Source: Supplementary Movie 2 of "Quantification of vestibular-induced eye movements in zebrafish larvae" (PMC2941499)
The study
The authors rotate zebrafish larvae on a motorised platform, film their eyes and measure eye movements by image analysis, comparing ages, genotypes and rotation axes.

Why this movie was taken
To compare one mutant in two lighting conditions, to help separate vestibular from visual responses. The larva is a 5 dpf homozygous cdh23 1619ag mutant; earlier work reported that these mutants lack hair-cell microphonics. Upper panel: dark (infrared illumination, about 820 nm). Lower panel: bright light. The body is held in agarose and the eyes are freed. In the standard set-up the larva is head down and the platform swings sinusoidally ±45° at 0.25 Hz (4 s per cycle) about an earth horizontal axis. The camera turns with the larva, so the rotation itself is not seen. There is no fluorescent marker; the eyes are the large dark ovals. The infrared LED is switched off for 100 ms once per cycle as a synchronising signal, giving dark frames. Recording was about 7.8 frames per second; the movie's playback speed and scale are not given.

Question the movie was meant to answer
What do this mutant's eyes do during platform rotation in the dark and in bright light?

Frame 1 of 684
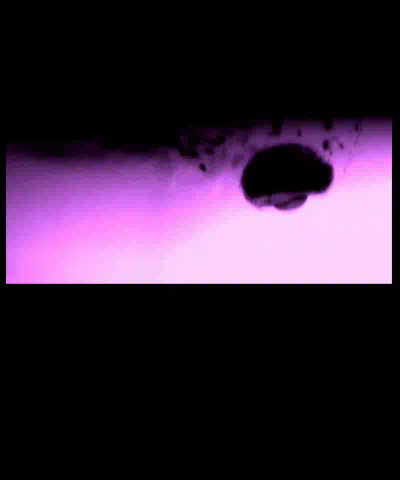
A gaze-stabilising reflex is being tested with one of its sensors disabled. In a normal larva of this age, tilting shifts the otolith over the utricle's hair bundles. Tip links then pull transduction channels open, and the signal passes through vestibular afferents and brainstem neurons to the extraocular motoneurons, which counter-rotate the eyes. Other work finds that canal-driven reflexes appear only much later, leaving the otolith as the tilt sensor in head-down larvae [PMC6113563]. Cadherin 23 forms part of the tip link, so these mutant hair cells, which lack microphonics, should send little or no tilt signal. A second route, from retina through pretectum to the same motoneurons, can drive the eyes from image motion if there is light the larva can see. Dark versus bright light therefore asks whether any eye movement needs vision, and movement in light would also show that the motor pathway works.

The mutant has built a well-formed eye: dense retinal pigment epithelium blocks the transmitted light, the transparent lens bulges from the pupil, and melanophores dot the adjacent head skin. Only one eye is clearly visible, in the panel under infrared. That light is meant to be invisible to the larva, although larvae in another study avoided 860 nm light [PMC6261574], so darkness may not be complete. The bright-light panel is black here, so that condition cannot be judged yet. This single frame gives a starting eye position and says nothing about movement.

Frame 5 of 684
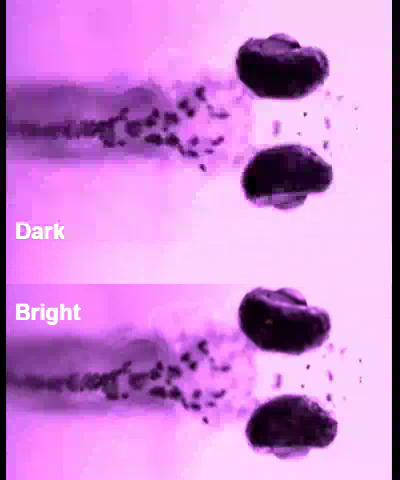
The mutant's eyes can now be compared in both conditions, but no reflex cycle has been seen yet. Once the infrared LED lights the whole view, the same melanophore pattern appears in both panels, which fits a single larva. In the first frame the illumination was probably partly off; no eye was missing.

In the dark, the eye visible from the start keeps the same outline and lens position. That fits utricular hair cells sending no tilt signal, but this is only a small part of a 4 s cycle, so a working reflex might also have shown little change.

In bright light, the two eyes sit less symmetrically: one exposes more of its lens and pupil, the other less. If the larva hangs head down and swings about an earth horizontal axis, compensation should turn one eye nasally as the other turns temporally. A visually driven turn of that kind could produce this asymmetry, but so could a different resting position or spontaneous gaze. Only a swing repeated with the platform would show that vision drives it.

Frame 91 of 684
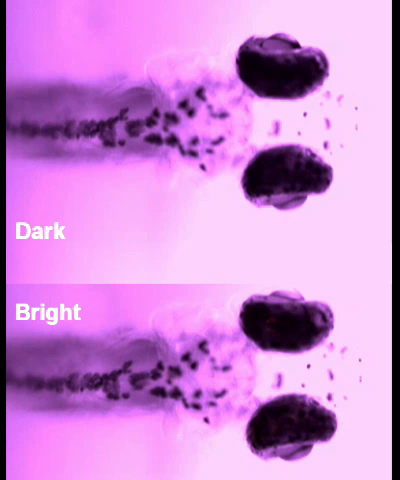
In bright light, the mutant's eyes turn slowly and are then reset by a fast jump, the pattern of optokinetic nystagmus. From frame 5 to 17 the first eye, the one with more lens exposed, drifts its nasal end about 5° toward the midline while its partner turns temporally. Around frames 19–21 both eyes jump back by about 7–9°, hiding much of the first eye's lens. The first eye then creeps nasally until about frame 45 and reverses, turning about 5° temporally by now as its partner turns nasally. The head melanophores do not rotate, so the extraocular muscles are moving the eyes. Retinal motion signals relayed through the pretectum probably grade the slow drive, and a brainstem burst probably fires the jump. One cycle cannot yet prove platform locking. The foremost pigment spots shift forward and fade from the jump until about frame 45, perhaps with a jaw movement.

In the dark, both eyes keep nearly the same angle, with at most about 1° of early creep. Each recorded image spans about four movie frames, so playback is probably near real time and this covers about 3 s. A wild-type larva in the companion infrared movie swings its eyes about 10° per cycle, so the stillness strengthens the case for a silent utricular pathway.

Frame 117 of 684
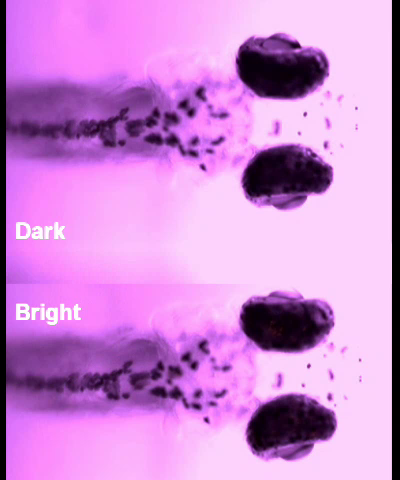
In bright light, the mutant's eyes are finishing a slow turn. The first eye rotates about 3° further temporally and its partner a similar amount nasally until about frame 109, and both then stop. There is no saccade, so the lateral rectus of one eye and the medial rectus of the other are probably being driven by a smoothly changing signal. This extends the slow phase that began near frame 45 and keeps visual following as the better reading; a spontaneous shift would more likely be a step and a hold. The stop may mark a turning point of the platform swing, where image motion briefly falls to zero.

In the dark, neither eye turns by a measurable amount, consistent with utricular hair cells that send no usable tilt signal. At near-real-time playback this interval is only about 0.9 s and adds modest evidence. The eyes in light moved during the same period, so the motor pathway works, and their stillness in the dark can begin to be credited to the lack of vision.

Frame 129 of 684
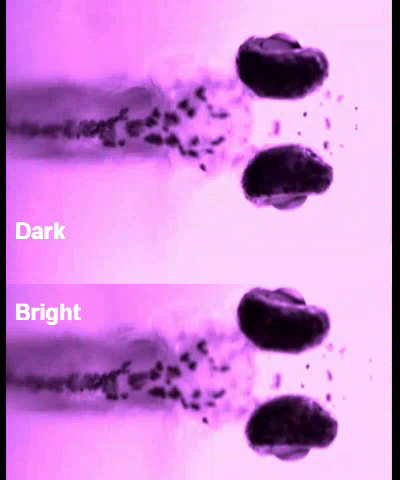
In bright light, the mutant reverses its slow turn and then makes a rapid conjugate saccade in the new direction. Across the synchronising blackout the first eye starts to swing its nasal end toward the midline by about 2°, and its partner turns temporally. Between frames 127 and 129 both then jump the same way, the first eye by about 8° and exposing more lens. The medial rectus of the first eye and the lateral rectus of the second probably pull together, driven by a brainstem saccade burst. Because this jump goes with the new slow turn rather than against it, it is not a classical optokinetic reset; a spontaneous saccade or a visually triggered one would fit. The foremost pigment spots again shift forward and fade, as at the first jump.

In the dark, neither eye visibly moves.

The synchronising blackout lasts about four movie frames, as expected for one recorded image near real time, and it follows the partly dark first frame by about 119 movie frames. The movie so far spans about one platform cycle. Eyes that stayed almost still in the dark throughout that cycle support a lost tilt reflex, pending more cycles.

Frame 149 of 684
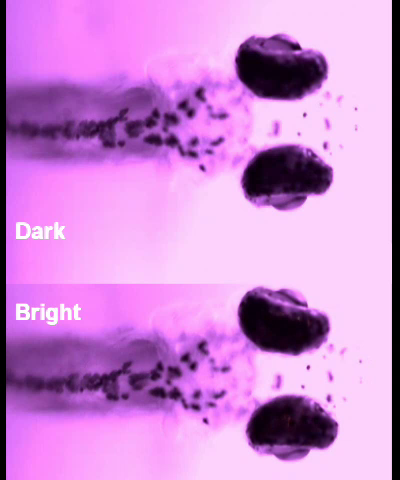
In bright light, the mutant's eyes are in a slow optokinetic phase. The first eye swings its nasal end about 5° further toward the midline over 0.6 s, while its partner turns temporally by about 2°. The head melanophores do not rotate with them. The turn is in the same direction and follows the synchronising signal as the first slow drift of the movie did, so retinal image motion relayed through the pretectum probably sets its timing. The partner's smaller turn shows that drive to the two eyes is not equal. A drifting gaze-holding signal after the saccade would be expected to bring the eyes back, not carry them further from their previous position.

The foremost pigment spots return to their usual place by about frame 145.

In the dark, the first eye may creep nasally by about 2°, and the other barely changes. This is slow and small beside the turn in light, but it is in the same direction, so the dark eyes are not perfectly still. Residual tilt input, faint vision under infrared or spontaneous drift could each explain it.

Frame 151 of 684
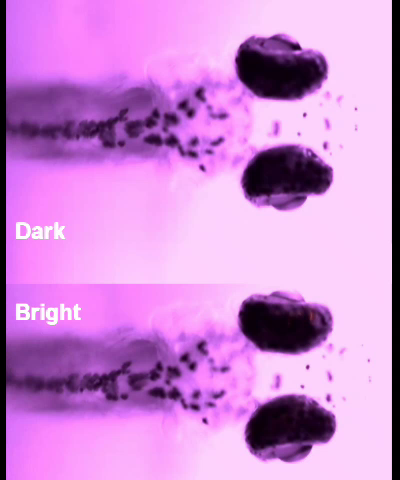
In bright light, the mutant makes a fast conjugate saccade that resets the slow turn. Within two movie frames, probably under 0.1 s, the eye that had been drifting nasally swings its nasal end about 10° away from the midline and hides more lens. Its partner turns nasally by a similar amount and exposes more, while the melanophores over the brain do not rotate. A brainstem burst probably drives the first eye's lateral rectus through abducens motoneurons. Abducens internuclear neurons would recruit the partner's medial rectus.

A slow phase followed by a quick opposite reset is the pattern of optokinetic nystagmus; in other larval work such fast phases recentre the eye in the orbit [PMC7618497]. It comes about 29 movie frames after the synchronising signal; the first such reset came about 20 frames after the start. The foremost pigment spots shift forward too, perhaps with a jaw movement, hinting at a wider motor event.

In the dark, both eyes keep their angle, but so short an interval barely tests the tilt reflex.

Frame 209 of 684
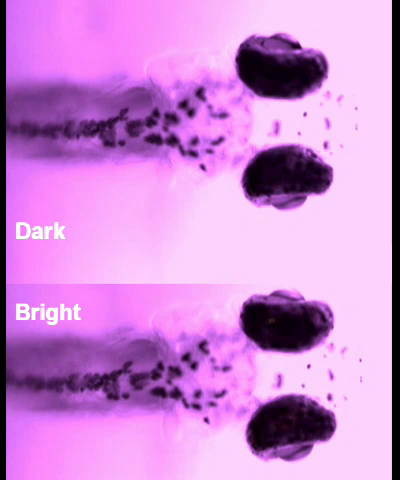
In bright light, the mutant begins another slow turn, now in the opposite direction. The first eye drifts about 2° nasally until about frame 165 and then turns about 5° temporally; its partner first rebounds from the saccade and then turns about 6–8° nasally. This is the continued visual tracking that optokinetic nystagmus requires. The reversal falls about 44 movie frames after the synchronising signal, matching the one near frame 45 in the first cycle, so the slow phases appear locked to the platform. A changing glint over the eyes also suggests that the platform kept turning relative to a fixed light.

The foremost pigment spots stay forward at first, then settle back by about frame 175 while the eyes keep turning. This supports a jaw or mouth movement that began around the saccade but ended independently of it, probably driven by cranial motor neurons outside the eye circuit.

In the dark, the first eye moves by only about 1°, creeping nasally to about frame 165 and then easing back, and the other moves less. A rotation this small is far below the wild-type swing of about 10°, so it still supports a largely lost utricular tilt reflex, but its timing resembles the slow phase in light.

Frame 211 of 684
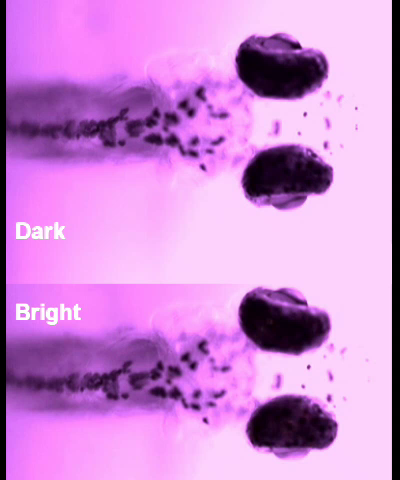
In bright light, the mutant makes another rapid conjugate saccade that resets a slow turn of roughly 1.5 s. Within two movie frames, probably under 0.1 s, the eye that had been drifting temporally swings its nasal end about 10° toward the midline and shows more lens. Its partner turns temporally by a similar amount and hides much of its lens, while the melanophores over the brain do not rotate. A brainstem burst probably recruits the first eye's medial rectus and the partner's lateral rectus.

Because the jump opposes the slow phase before it, it fits a fast phase of optokinetic nystagmus. It is opposite in direction to the saccade near frame 151, as expected if the platform, and so the image motion, has reversed.

The foremost pigment spots again shift forward and fade, as around the earlier saccades. This recurrence strengthens the idea of a joint eye and jaw motor event.

In the dark, neither eye moves, but this interval is too brief to test the tilt reflex.

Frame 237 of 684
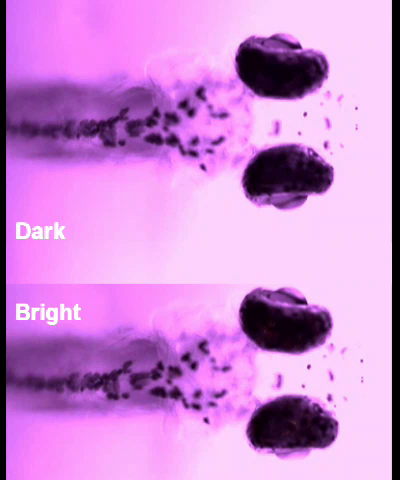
In bright light, the mutant's eyes relax after the reset and then reach a turning point. The first eye gives back about 3–4° within a few movie frames, and its partner eases back more gradually by about 2–3° until about frame 230. The fast loss would fit a saccade burst stronger than the tonic motoneuron drive that follows; the slower easing continues the direction of the slow phase before the saccade. Both eyes then almost stop, as they did at a similar point in the previous cycle, where image motion should be slowest.

The snout movement ends while the eyes are nearly still: the foremost pigment spots stay forward and faint, then settle back over about 20 movie frames, roughly 0.7 s. Probably a brief jaw contraction and relaxation starts alongside the saccade, but its motor pool falls silent while extraocular motoneurons keep firing.

In the dark, any change is about 1° or less and cannot be resolved with confidence. This interval of about 0.8 s adds modest support for a weak or lost utricular reflex.

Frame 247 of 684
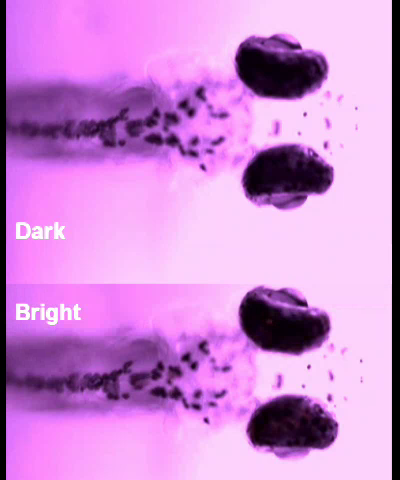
In bright light, the mutant's eyes start a new slow optokinetic phase. The eye already turned nasally rotates about 3–4° further, bringing its nasal end closer to the midline, and its partner turns temporally by about 2°. The angle changes gradually before and after the synchronising blackout, so this is a slow phase rather than a small saccade. Retinal motion signals probably shift drive smoothly toward the first eye's medial rectus and the partner's lateral rectus.

This blackout comes about 238 movie frames after the partly dark first frame, which fits two 4 s cycles in near real time. In each cycle so far the same nasal turn of the first eye has accompanied the signal, which strongly favours a movement locked to the platform. Saccades have shifted the starting position from cycle to cycle, but the direction of slow turning has been the same.

In the dark, any turn is below about 1°. Across roughly two cycles the dark eyes have moved by only a few degrees, which supports a largely lost utricular reflex.

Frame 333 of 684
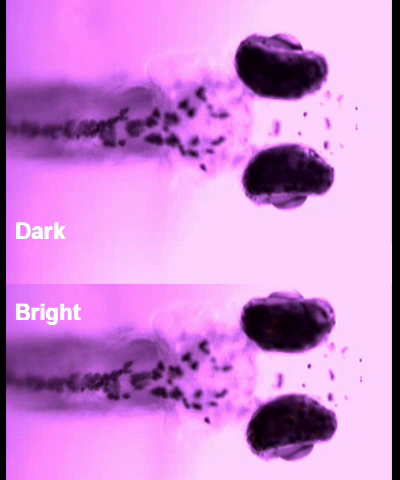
In bright light, the mutant completes a full round of optokinetic nystagmus. The first eye continues nasally by about 5° until frame 259. Both eyes then make a fast reset: by frame 263 the first eye has swung its nasal end about 12° away from the midline and its partner has turned nasally by about 9°, with old and new outlines overlapping in one blended frame. A brainstem burst probably drives the first eye's lateral rectus and the partner's medial rectus. After a pause until about frame 295, both eyes turn slowly the other way, the first eye about 7° temporally and the partner about as far nasally. The foremost pigment spots shift forward after the saccade and then settle.

This reset falls about 21 movie frames after the signal, close to those in the previous two cycles, so both slow and fast phases recur with the platform.

In the dark, the eyes now clearly move. The first eye turns nasally by about 4–6° by frame 271, partly in a quick step, and the other turns temporally by about 2–3°; both then ease back over about 2 s. This is smaller than in light but runs in the same direction and at about the same phase. Weak residual tilt input, faint vision under infrared or another sense could drive it, so the tilt response may be reduced rather than absent.

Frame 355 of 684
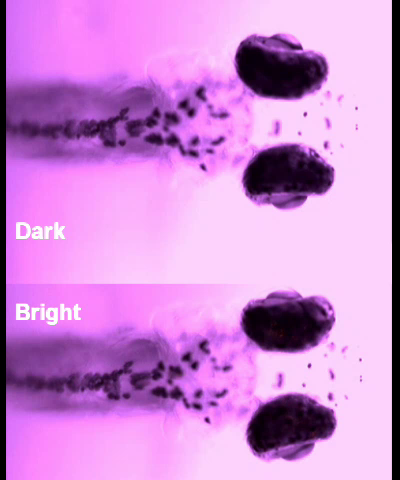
In bright light, the mutant's slow phase continues and then reaches its turning point. The first eye rotates about 4° further temporally, hiding most of its lens, and its partner turns about 3–4° further nasally with its lens edge moving forward. Both stop at about frame 350 and begin to turn back very slightly. The head melanophores do not rotate. Visual motion signals are probably still shifting drive toward the first eye's lateral rectus and the partner's medial rectus until the platform slows.

This turning point lies about 110 movie frames after the last signal, as in the first cycle, when the eyes stopped near frame 109. No saccade has interrupted this slow phase, so it has carried the eyes further than before.

In the dark, the first eye finishes easing back and changes by less than 1°, and the other stays still. At roughly 0.7 s this interval adds little, but it is also the phase at which the eyes in light barely move.

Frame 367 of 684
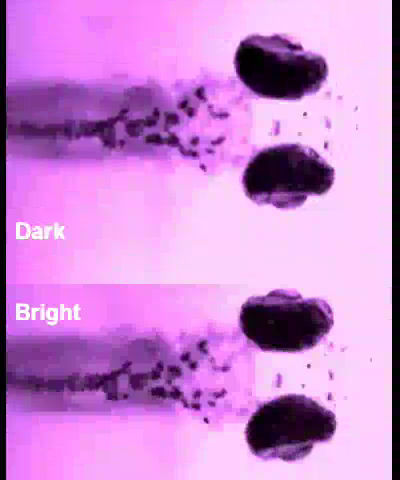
In bright light, the mutant's slow phase has reversed. The first eye swings its nasal end about 3–4° toward the midline and its partner turns temporally by about 3°. Image detail is coarser after the blackout, but the turn is larger than that blur. Drive probably passes smoothly from the lateral to the medial rectus of the first eye as image motion changes direction.

The blackout recurs about 120 movie frames after the last, supporting near-real-time playback and three platform cycles so far. At the previous signal the first eye was turned nasally; now it is turned temporally. Gaze position at the same platform phase therefore differs between cycles, because saccades reset it, but the direction of slow turning is the same. Platform locking shows in eye velocity rather than in eye position.

In the dark, the first eye turns nasally by about 1°, the same direction as in light, and the other is almost still. A tilt response in the dark, if present, remains far smaller than the wild-type swing of about 10°.

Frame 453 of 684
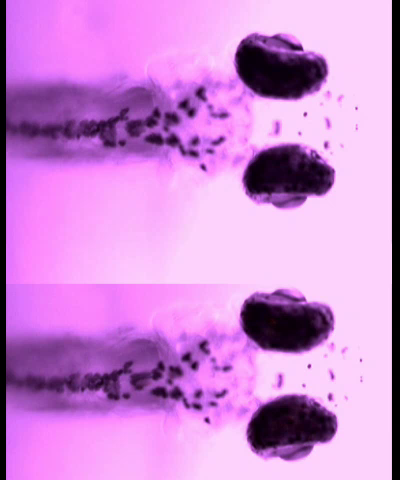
In bright light, the mutant makes its largest uninterrupted slow optokinetic swing so far. The first eye gradually turns its nasal end about 15° toward the midline until about frame 405, then eases back by about 8–9°, ending some 6° nasal of where it started. The partner makes a smaller opposite turn and return, while the brain melanophores do not rotate. Retinal motion signals relayed through the pretectum probably shift drive smoothly between the medial and lateral recti. The reversal comes about 45 movie frames after the signal, as in earlier cycles.

The foremost pigment spots move forward twice, from about frame 369 to 385 and from 405 to 420. The first shift has no saccade; the second accompanies only a brief dip of a few degrees in the first eye. The jaw movement therefore does not need a large saccade.

In the dark, the first eye turns nasally by about 4° until about frame 395 and returns by about 3°; the other turns by about 2–3° and partly returns. The head shifts equally in every cycle but does not rotate, and the first cycle showed almost no such turn, so passive sagging alone explains it poorly. Either some tilt signal survives, or infrared is not fully dark to this larva.

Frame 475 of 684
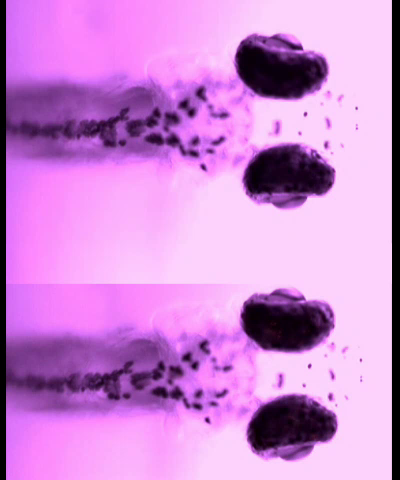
In bright light, the mutant's slow phase is running out. The first eye turns about 2–3° further temporally until about frame 470 and its partner about 2° nasally, and then both stop. Drive to the lateral rectus of the first eye and the medial rectus of the second is probably levelling off as image motion slows.

The stop comes about 110 movie frames after the last signal, the same phase as the stops near frames 109 and 350. The timing of the slow phases has therefore repeated in the first, third and fourth cycles, even though gaze position has not. Platform locking of a visual response is now well supported; a fresh nasal turn of the first eye around the next signal would support it further.

In the dark, the first eye eases temporally by about another 1° and then stops, and the other barely moves. At roughly 0.7 s, this adds only a little, but the small dark movement keeps the same timing as the large one in light.

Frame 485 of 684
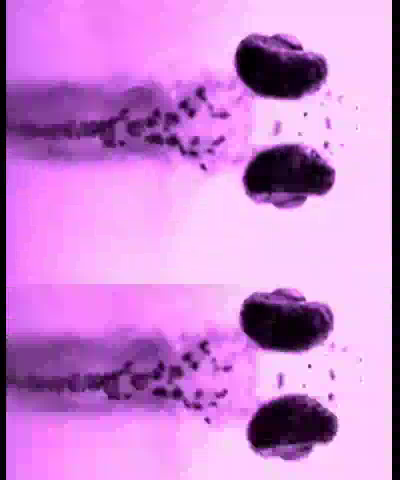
In bright light, the mutant's eyes have begun the next slow swing. The first eye turns nasally by about 2–3° and its partner temporally by about 3°, across the synchronising blackout and without a saccade. Image detail is coarser just after the blackout, but the turn is in progress on both sides of it. Drive is probably passing smoothly to the first eye's medial rectus and the partner's lateral rectus.

This blackout comes about 118 movie frames after the last one, so the platform has begun another cycle. The same nasal slow turn has accompanied every signal so far, as expected for a visual response locked to the platform.

In the dark, the first eye turns nasally by about 1° and the other by less. The two panels' blackouts nearly coincide, so both conditions are seen at about the same platform phase and turn in the same direction. Roughly 0.3 s is too short to say more about how much tilt signal the mutant's utricle sends.

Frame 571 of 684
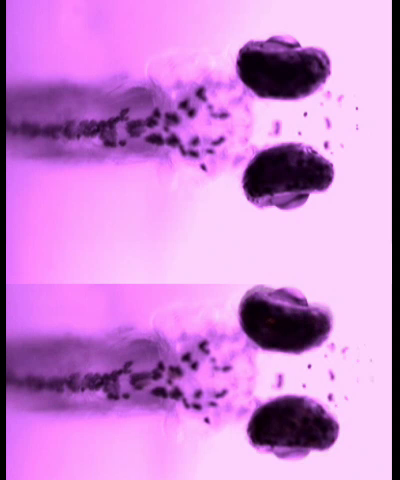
In the dark, the mutant makes its first large rapid conjugate saccade. The first eye creeps nasally by about 3° until frame 507; by frame 509 its nasal end has swung about 12° away from the midline and the other eye has turned about 10° nasally. Both overshoot, relax by about 2–3° within some 12 movie frames, and then drift only 1–2°. The foremost pigment spots shift forward with this saccade too. Larvae also make spontaneous saccades in the dark [PMC5050213], but this one opposes a slow creep and falls about 28 movie frames after the signal, where resets occur in light, so it could be the fast phase of a weak nystagmus. The motor pathway clearly works without bright light.

In bright light, the slow swing repeats. The first eye turns about 8° nasally until about frame 529, then about 6° temporally by frame 565, and its partner does the opposite. A fast reset follows: the partner jumps temporally first, at about frames 565–567, and the first eye turns nasally from about frame 570, with old and new outlines blended. The foremost pigment spots shift forward near frames 501–513 without a saccade, and again with this one. Platform-locked visual following is therefore reinforced.

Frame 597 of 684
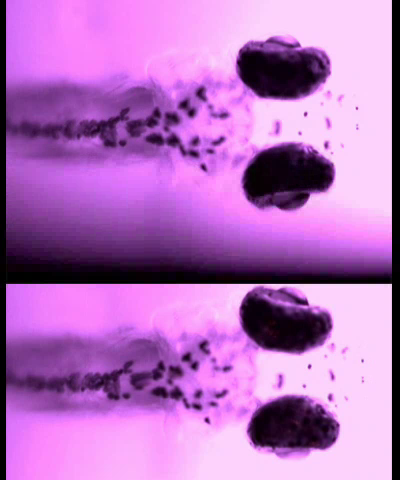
In bright light, the mutant's eyes finish the reset and then begin a new slow turn. The first eye reaches its most nasal position near frame 573, gives back about 3° by frame 585, and then turns nasally again by about 1°. The partner also relaxes before steadying. The quick loss suggests a saccade burst stronger than the tonic drive that follows, as after the saccade near frame 211. The foremost pigment spots fade further, then return to their original place by about frame 588. As before, this suggests a brief jaw contraction and relaxation that ends before eye muscle drive does.

In the dark, both eyes change by less than 1°. Since about frame 525 the first eye has drifted about 2° temporally and now stops, the phase at which the eyes in light also reach a turning point. A wild-type reflex would have swung the eyes by about 10°, so the tilt response is at best weak.

The synchronising blackout is just beginning in the dark recording. Near this signal in bright light, the first eye is nasal, not temporal as at the last two, because a saccade has just reset it; the slow turning direction is unchanged.

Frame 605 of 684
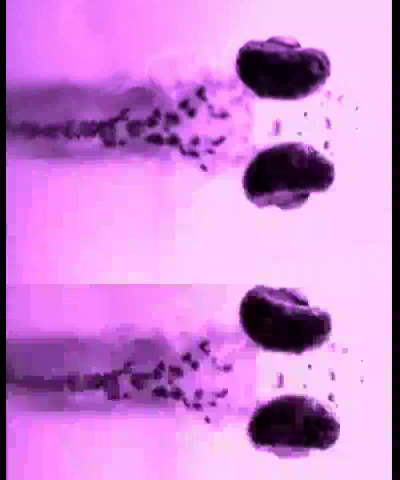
In bright light, the mutant's slow nasal phase gathers speed through another synchronising blackout. The first eye turns its nasal end about 2–3° toward the midline and its partner turns temporally by about 1°, without a saccade. The detail is coarse after the signal, but both ways of judging the first eye, its outline and its surface pattern, show the turn. Drive to its medial rectus is probably rising smoothly.

This blackout comes about 118 movie frames after the last, completing roughly five platform cycles. At every one of these signals the first eye has been turning nasally in light, whatever its position, so vision is driving a dependable slow following movement.

In the dark, the first eye turns nasally by about 1° and the other barely moves. The dark-recorded eyes kept one range of gaze at the earlier signals and now hold a different one, reached by the saccade near frame 508. Position therefore says little about tilt; the small slow turn in the same direction at successive signals is the better clue that a weak platform-related drive remains.

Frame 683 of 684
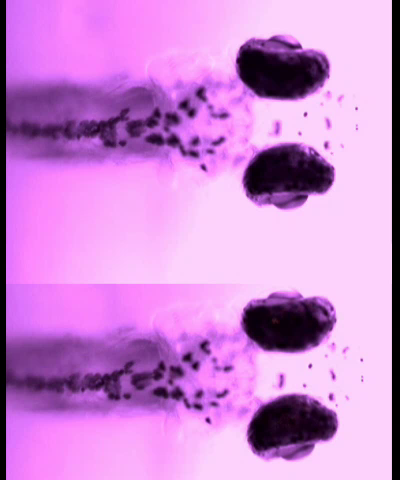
In bright light, the mutant completes another round of optokinetic nystagmus. The first eye turns about 4–5° further nasally until frame 621, and both eyes are then reset. The partner jumps about 9° nasally by frame 625; the first eye swings its nasal end about 20° away from the midline in two stages by frame 629. Bursts to the first eye's lateral rectus and the partner's medial rectus would explain this. After a partial rebound, both turn slowly the other way from about frame 653, the first eye by about 7° temporally and the partner by about 9° nasally. The foremost pigment spots again shift forward with the reset. It starts about 21 movie frames after the signal, like the resets near frames 20, 151 and 261.

In the dark, the first eye turns nasally by about 3° and the other temporally by about 3° until about frame 645, then both ease back by about 1°. Across the movie the mutant's motor pathway works and visual following is strong and platform-locked. The dark response is not absent: it averages about 2–3° per cycle, against about 10° in a wild-type larva. That fits utricular hair cells with little transduction, though weak residual transduction or infrared vision may account for what remains.

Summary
In normal larvae, tilt-sensitive utricular hair cells drive brainstem neurons and then extraocular motoneurons, which counter-rotate the eyes. Cadherin 23 forms part of the hair cells' tip links, so this mutant should send little tilt signal. Retinal image motion can reach the same motoneurons through the pretectum. Blackouts about 119 movie frames apart indicate near-real-time playback, giving about 23 s and nearly six platform cycles.

In bright light, the eyes turned slowly together in every cycle, averaging about 10° peak to peak in the first eye and about 8° in its partner. The first eye turned nasally around each signal, reversed about 45 frames later and turned temporally until about frame 110 of the cycle. Large fast saccades came near frames 20, 128, 150, 210, 261, 565–573 and 621–629; all but the one near 128 opposed the slow phase before them, the pattern of optokinetic nystagmus. One cycle (about 367–475) ran with no large reset.

In the dark, slow turns with the same timing were much smaller, about 3° and 2°, under 1° in the first cycle and up to 4–5° in one eye later. One conjugate saccade of 10–12° came at frames 507–509 (17 s).

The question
In bright light, this mutant's eyes follow the platform with slow phases and resets (for example 129–149, 151–209, 263–350, 367–475, 485–565), so vision and oculomotor output work. In the dark, the response is greatly reduced but not absent: a small rotation recurs with the cycle (clearest at 247–333 and 367–453). A wild-type larva in the companion infrared movie swings its eyes about 10°, with the same timing. This fits a largely lost utricular input. Weak residual transduction, infrared vision (larvae in other work responded to 860 nm light [PMC6261574]) or another sense could drive the remainder. Platform position is not shown, and one mutant and one wild-type larva cannot establish the cause.

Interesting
1. The small dark rotation grew after the first cycle and kept the timing of the light response. The mutant may retain some tilt input, or may see 820 nm light. The head's cyclic shift was equal in all cycles and without rotation, which argues against simple sagging. Confidence is moderate that the rotation is real and low for its origin. Repeating the test in mutants under longer-wavelength infrared, with a blinded group, would separate the two.

2. The foremost pigment spots shifted forward at every large saccade, including the one in the dark, and settled within about 0.3–1 s. Jaw and eye motor pools may share a transient command. Confidence is high for the coincidence but low for a shared command, since spots also moved near 369–385, 405–420 and 501–513 without a large saccade. Jaw filming with calcium imaging of cranial motoneurons would test it.

3. Gaze position differed between matching platform phases while slow-turn direction was the same. Visual motion seems to set eye velocity and saccades reset position, so hair-cell input may not be needed for that division of labour. Confidence is moderate, from one larva. Measuring slow-phase velocity against platform position in mutants and siblings would test it.

